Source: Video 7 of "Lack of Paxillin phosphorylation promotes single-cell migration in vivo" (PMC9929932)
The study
The authors image focal adhesions and cell migration in living zebrafish larvae and compare them with cells in culture, testing the role of tyrosine 118 (Y118) of the focal adhesion protein Paxillin.

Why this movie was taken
It compares macrophages carrying different Paxillin versions in a wound assay. The tail of 3-day-old larvae was cut with a scalpel and macrophages were imaged within 4 h. Three panels, labelled: left, wild-type Paxillin-EGFP; middle, Y118E (mimics phosphorylation); right, Y118F (cannot be phosphorylated), all expressed from a macrophage promoter (mpeg). The lines were crossed to a macrophage membrane reporter (mfap4:tdTomato-CAAX). Cells are shown in grey; the channel is not stated, but is probably tdTomato, which was used for the velocity analysis. Coloured dots and lines are tracks of individual macrophages (FIJI Manual Tracking). Maximum intensity projections of Z-stacks, one frame every 30 s for 10 min, played at 7 fps. Scale bar 10 µm. The wound position is not labelled.

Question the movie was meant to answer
Does the Y118 state of Paxillin affect how macrophages move after a tail wound, and if so how?

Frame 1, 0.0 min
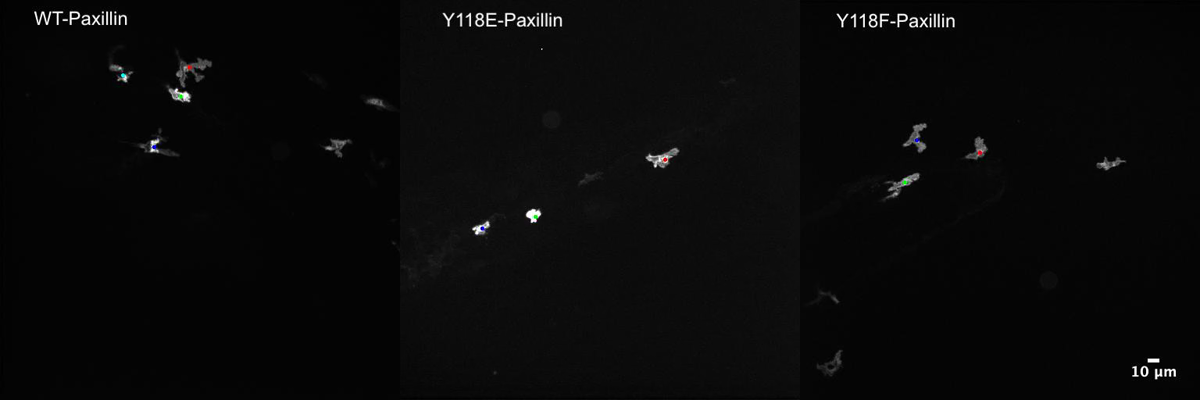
These macrophages are innate immune cells that crawl through the tissue of the larval tail, drawn toward damage by signals released from the cut. A macrophage moves by pushing out actin-driven protrusions, gripping the matrix through integrins and pulling its rear free, so its speed depends partly on how it builds and releases adhesions. Paxillin is a scaffold at those adhesions. In cultured cells, FAK and Src phosphorylate it at Y118, which recruits partners such as Crk and promotes adhesion turnover. The movie asks whether that holds in a living animal, by comparing wild-type Paxillin with a phosphomimetic (Y118E) and a non-phosphorylatable form (Y118F), probably expressed on top of the cells' own Paxillin.

At the start, the cells are scattered singly or in loose groups and already polarised or branched, as expected of macrophages exploring tissue. The wild-type cells range from compact to highly branched. Two tracked Y118E cells are compact and the third is more extended. The tracked Y118F cells carry broad lobes, and one is elongated with a forked end, though a still cannot say whether that end leads or trails. With three or four tracked cells per panel, these shapes cannot be assigned to genotype, and speed is not yet measurable.

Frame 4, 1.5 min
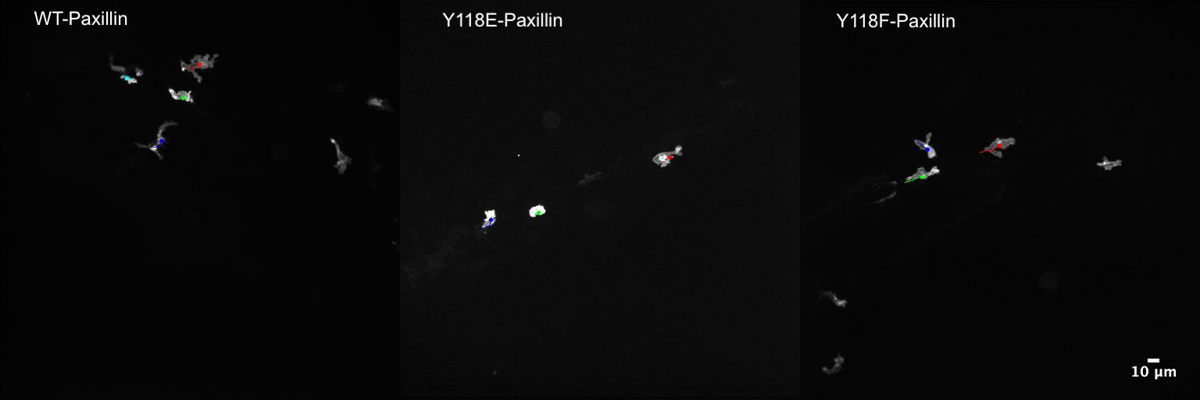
The three tracked Y118F macrophages are taking the lead, travelling roughly 12 to 18 µm in 1.5 min, against about 2 to 8 µm for wild-type cells and 4 to 10 µm for Y118E cells. The elongated Y118F cell advances away from its forked end. The prongs stretch, and by 1.0 min a hairpin-shaped piece stays behind with a visible gap. This could be membrane shed at a rear attachment that did not release. However, the hairpin curves around the blunt tip of a faint, fixed tissue structure, so it may equally be a separate thin macrophage hugging that surface, which only overlapped the crawling cell in projection. The neighbours retract old lobes and push out new ones within 30 to 60 s.

Wild-type cells also remodel, one extending a long curved arm while its body shifts less, so protrusion alone does not give speed. Two Y118E cells change shape but gain only about 4 µm, while the third advances about 10 µm, further than any tracked wild-type cell.

If this holds, blocking Y118 phosphorylation does not slow these cells, contrary to the simple culture-based expectation. So few cells over so short a time make this only a first hint.

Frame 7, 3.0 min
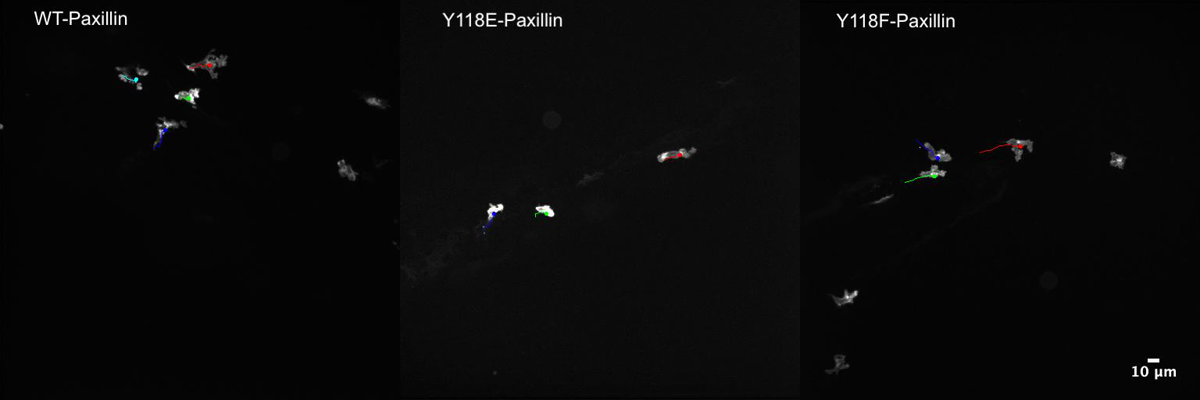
Macrophages in all three panels now move their bodies forward, and the Y118F lead comes mainly from one cell. That cell stretches to a long thin rear by 2.0 min and has largely drawn it in by 2.5 min, while its body gains roughly 17 µm over the interval. This suggests prompt rear release, although adhesions are not resolved here. By 3.0 min it has begun to push a lobe out sideways.

The other two tracked Y118F cells cover about 11 to 12 µm. They appear to touch around 2.5 min, then part as one pushes lobes out to the side. Contact may have redirected it, but the projection could hide a depth gap. The hairpin loses its upper arm by 2.5 min, while its lower arm lengthens and then shortens to a small strand. It does not follow the crawling cell, so the two are independent by now, but this does not tell a shed piece from a separate cell.

The wild-type cell with the curved arm shortens it and moves about 10 µm toward it, so the arm was probably a leading protrusion that traction followed later. Other wild-type cells and the Y118E cells advance roughly 4 to 9 µm. Y118E cells can therefore migrate, and the gap between genotypes is narrower than it first looked.

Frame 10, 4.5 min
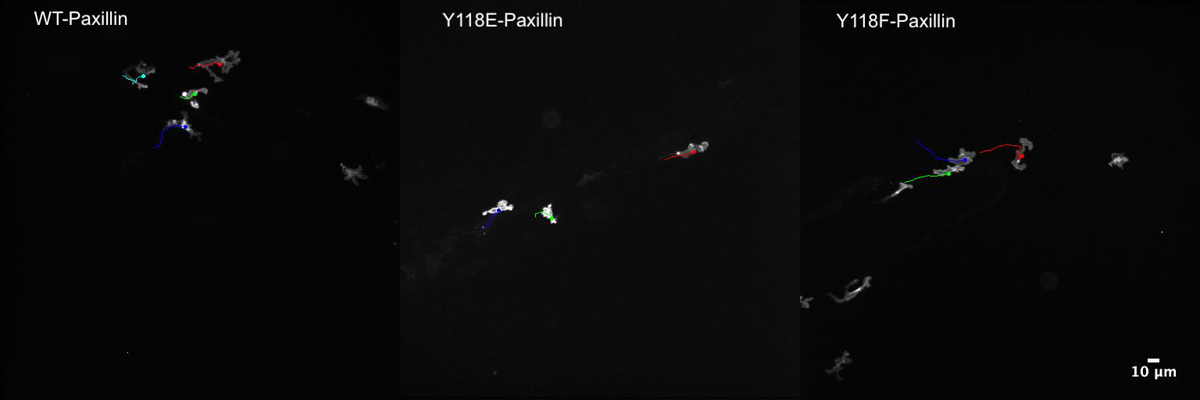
The Y118F macrophages keep moving, but the lead passes between cells. The earlier front-runner stalls and turns sideways, pushing lobes from opposite ends with a narrow waist between, so competing fronts are probably cancelling its net advance (about 9 µm). Its two neighbours gain roughly 23 and 11 µm and come together again, travelling the same way while touching or overlapping in projection. Any contact repulsion was therefore brief.

The thin strand more than doubles its signal, grows a forked front that advances about 17 µm, and draws its rear after it more slowly. A brightening, self-polarising strand looks like a living macrophage, probably one moving into the imaged depth from along the tissue surface it outlined; a motile cell fragment is less likely. A further Y118F macrophage enters the field behind the others from 3.5 min.

One wild-type cell covers about 18 µm and the others 7 to 9 µm. One Y118E cell stretches, draws in its rear and gains about 13 µm, more than three of the four wild-type cells and the stalled Y118F cell; the other two gain 5 to 7 µm. Individual variation thus overlaps between all three genotypes.

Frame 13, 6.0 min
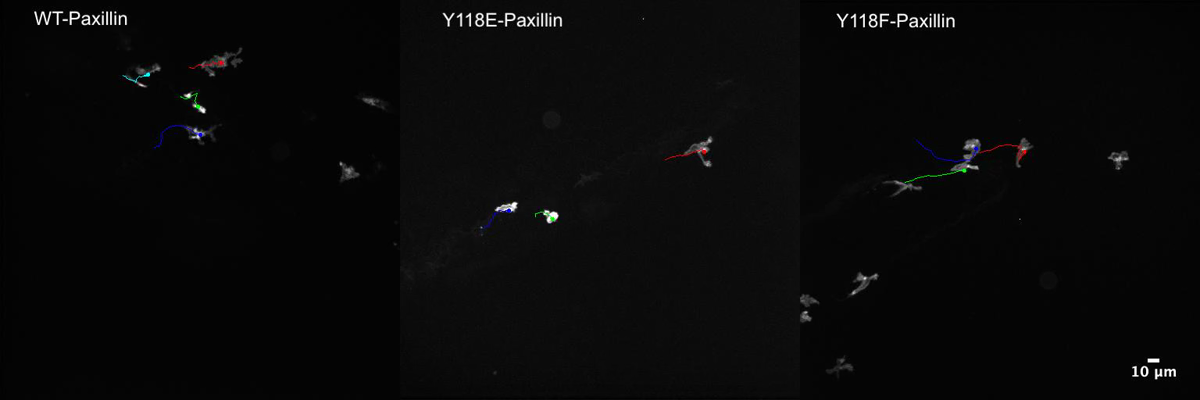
Competing protrusions are now limiting macrophages in every panel, and the Y118F lead narrows over this interval. The former Y118F front-runner moves only about 4 µm, but its two opposed lobes resolve into one broad end and a tapering tail, so it may be repolarising. Its two neighbours each gain about 13 to 14 µm, and the upper one turns aside while still touching or overlapping the other.

The former strand pushes forward about 7 µm and extends a second arm behind, becoming Y-shaped, which further supports a living macrophage. Below it, an untracked Y118F cell draws in its rear by roughly 20 µm, leaving a faint thread, while its front gains about 7 µm, so cells with this version can release their rear promptly. A second incoming Y118F macrophage enters behind it by 5.5 min, beside the first.

Two wild-type cells match the pair at about 11 to 14 µm, one turning sharply and stretching between two bright ends; the others gain 1 to 4 µm. Two Y118E cells gain about 9 µm, one with a newly forked front, while the third rounds up almost in place.

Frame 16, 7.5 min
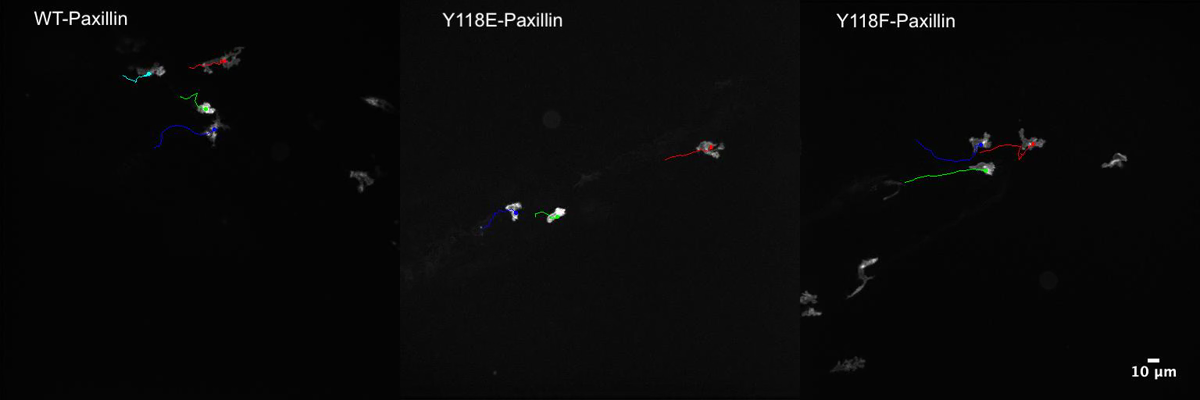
The leading Y118F macrophage shows a full crawling cycle. It pushes a lobe ahead through a narrow neck at 6.5 min, moves its body into it by 7.0 min and draws in its rear by 7.5 min, gaining about 18 µm. The former front-runner withdraws its tail within 30 s and advances about 11 µm the opposite way, confirming that it repolarised, then splits into several lobes. The third retracts the tail reaching its neighbour and separates, gaining only about 5 µm.

The untracked Y118F cell below extends one front arm by roughly 12 µm and shrinks the competing one, but its tail now stays put, so rear release varies even within a cell. The Y-shaped cell withdraws its front, dims, and is again a thin hairpin around the same blunt tissue tip that the hairpin outlined at 1.0 to 2.0 min. A shed scrap would be unlikely to advance and then return to the same contour, so a single macrophage sampling the space and falling back along that surface is the simpler reading, though depth change also contributes to the fading.

One tracked wild-type cell gains about 13 µm and another collapses its two ends into one while gaining about 7 µm; the remaining tracked wild-type cells gain 1 to 3 µm and the Y118E cells 4 to 7 µm. An untracked wild-type cell travels roughly 12 µm, so overlap persists.

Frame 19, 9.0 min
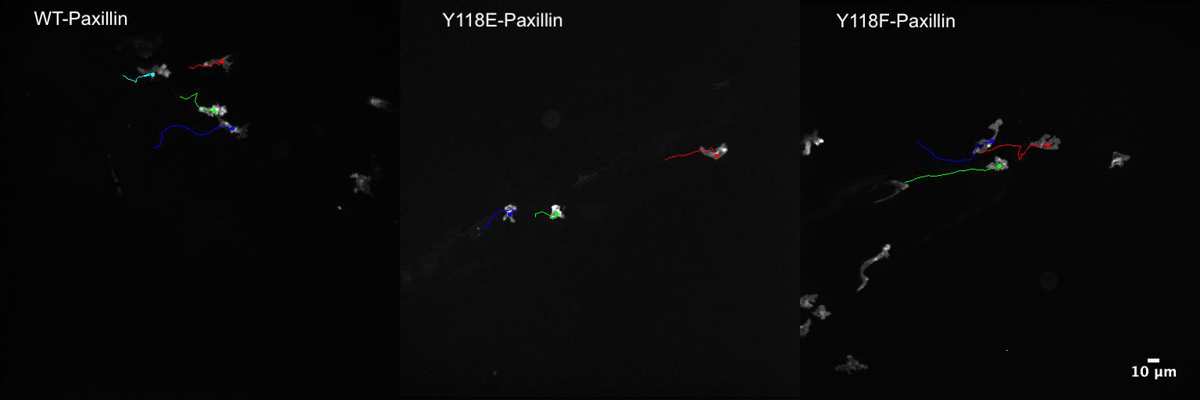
All three tracked Y118F macrophages move forward together, gaining about 10 to 13 µm each. The one that had stalled beside its neighbour grows a lobe from 8.0 min and by 9.0 min has pushed it far sideways on a thin neck, with most of the body still behind. The former front-runner merges its lobes into one elongated body, ending the competition between fronts, and the leader draws in its rear.

The untracked Y118F cell below drops its side arm by 8.0 min and extends its front by about 13 µm. Its tail holds until then and releases afterwards, moving up roughly 10 µm, so the earlier hold was a delay and not a failure. The hairpin-shaped cell brightens and rebuilds a pointed front, its second advance from the same tissue tip. More Y118F macrophages arrive behind the tracked group: a bright one pushes a front into the field by 9.0 min, and a third joins the two below.

One wild-type cell gains about 15 µm and another about 7 µm, the two brushing or overlapping on the way, while two barely advance. Y118E cells keep reshaping lobes, but one gains about 8 µm, largely sideways, one about 2 µm, and one slips back about 5 µm. They still protrude, so what seems to limit them is turning protrusion into forward steps.

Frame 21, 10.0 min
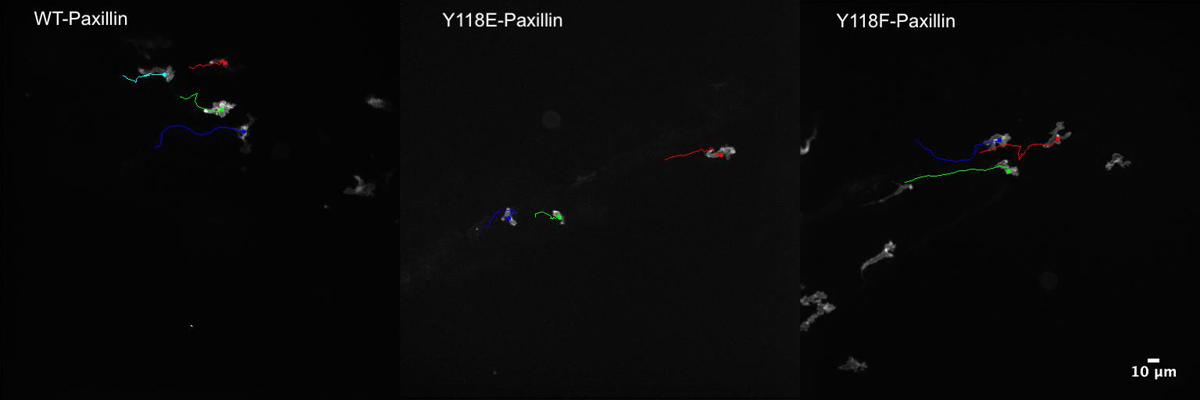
Protrusion choice decides the last minute. One Y118F macrophage abandons the lobe it had pushed sideways: the thin neck thickens, the lobe withdraws about 12 µm, and the body advances only about 7 µm elsewhere. The lobe was therefore probably exploratory or failed to win traction. The former front-runner also grows a side lobe, but moves its body into it and turns. It and the leader gain about 10 µm each. Below, the untracked cell draws in its rear by nearly 20 µm, leaving a faint thread, while its front forks and stalls. The newly arrived Y118F cells behind touch or overlap as a cluster, and the bright newcomer withdraws the front it had just extended.

Two wild-type cells match the fastest Y118F cells at about 11 µm. The slowest shrinks to a faint remnant while its bright neighbour does not, so it is probably leaving the imaged depth and its travel may be understated. Y118E cells gain about 4 µm.

Over 10 min, net travel is roughly 68 to 89 µm for Y118F, 29 to 38 µm for three wild-type cells and 78 µm for the fourth, and 20 to 48 µm for Y118E. Non-phosphorylatable Paxillin thus permits, and may favour, fast migration here, but these few cells cannot establish it.

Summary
Macrophages in the cut larval tail crawl by extending protrusions, gaining traction through integrin adhesions and freeing their rear. Paxillin helps regulate those adhesions, which are not resolved here. Tracked cells in all three panels drift in broadly the same direction, perhaps toward the wound, although its position is unmarked. In the Y118F panel further macrophages enter from behind from 3.5 min on, as would be expected if recruitment is continuing.

Y118F cells lead by 1.5 min. From 3 to 6 min the lead passes between them, as one cell stalls with opposed fronts and two others travel in apparent contact. By 7.5 min the stalled cell has repolarised, and the leader completes a cycle of protrusion, body advance and rear retraction. All three tracked Y118F cells advance again by 9 min.

One wild-type cell travels steadily throughout, while the other three progress more slowly; one of them fades from 7 min, probably leaving the imaged depth. Y118E cells keep changing shape but convert less of this activity into travel. One still gains about 13 µm between 3.0 and 4.5 min, and another slips back by 9 min. Across panels, protrusion alone does not give speed; one front must win and the rear must follow.

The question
Partly. The tracks at 10.0 min suggest that Y118 state affects migration: net travel is about 68 to 89 µm for Y118F, 29 to 78 µm for wild type and 20 to 48 µm for Y118E. Mean speed along the tracks is about 8.7 to 9.3, 4.2 to 9.3 and 3.6 to 6.0 µm/min. The 3.0 and 6.0 min frames show the Y118F lead building. Non-phosphorylatable Paxillin therefore permits, and may favour, fast migration. The phosphomimetic shows no clear gain: two of its cells travel least of all, but its fastest outdistances three of the four wild-type cells.

One wild-type cell matches Y118F, and two untracked Y118F cells move only about 6 and 19 µm in 10 min, so cell choice matters. With three or four tracked cells, apparently from one field per genotype, and no visible adhesions, neither the size of the effect nor its mechanism is established.

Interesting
1. A thin hairpin left behind one Y118F cell at 1.0 min later brightens, grows forked fronts (4.5 to 6.0 min), falls back by 7.5 min to the same curve around a faint, fixed tissue tip, and advances again by 10.0 min. It is probably a separate macrophage working along that surface, first seen overlapping the crawling cell. A motile fragment remains possible. Confidence is moderate. A nuclear marker and full Z-stacks would decide.

2. Stalls coincide with competing lobes, and movement resumes when one wins, as in the Y118F front-runner (6.0 to 10.0 min). Y118 state might influence how long a front persists, rather than only adhesion turnover. I am fairly sure of the pattern, but not of a genotype link. Tracking lobe lifetimes with an F-actin reporter in many cells, alongside Paxillin-EGFP, would test it.

3. Two Y118F macrophages travel while touching or overlapping around 6.0 min, then separate and continue the same way. Guidance may override contact repulsion, or they may lie at different depths. Confidence is low. Two-colour mosaic labelling in 3D, comparing contacts across genotypes and in unwounded tails, would distinguish these.

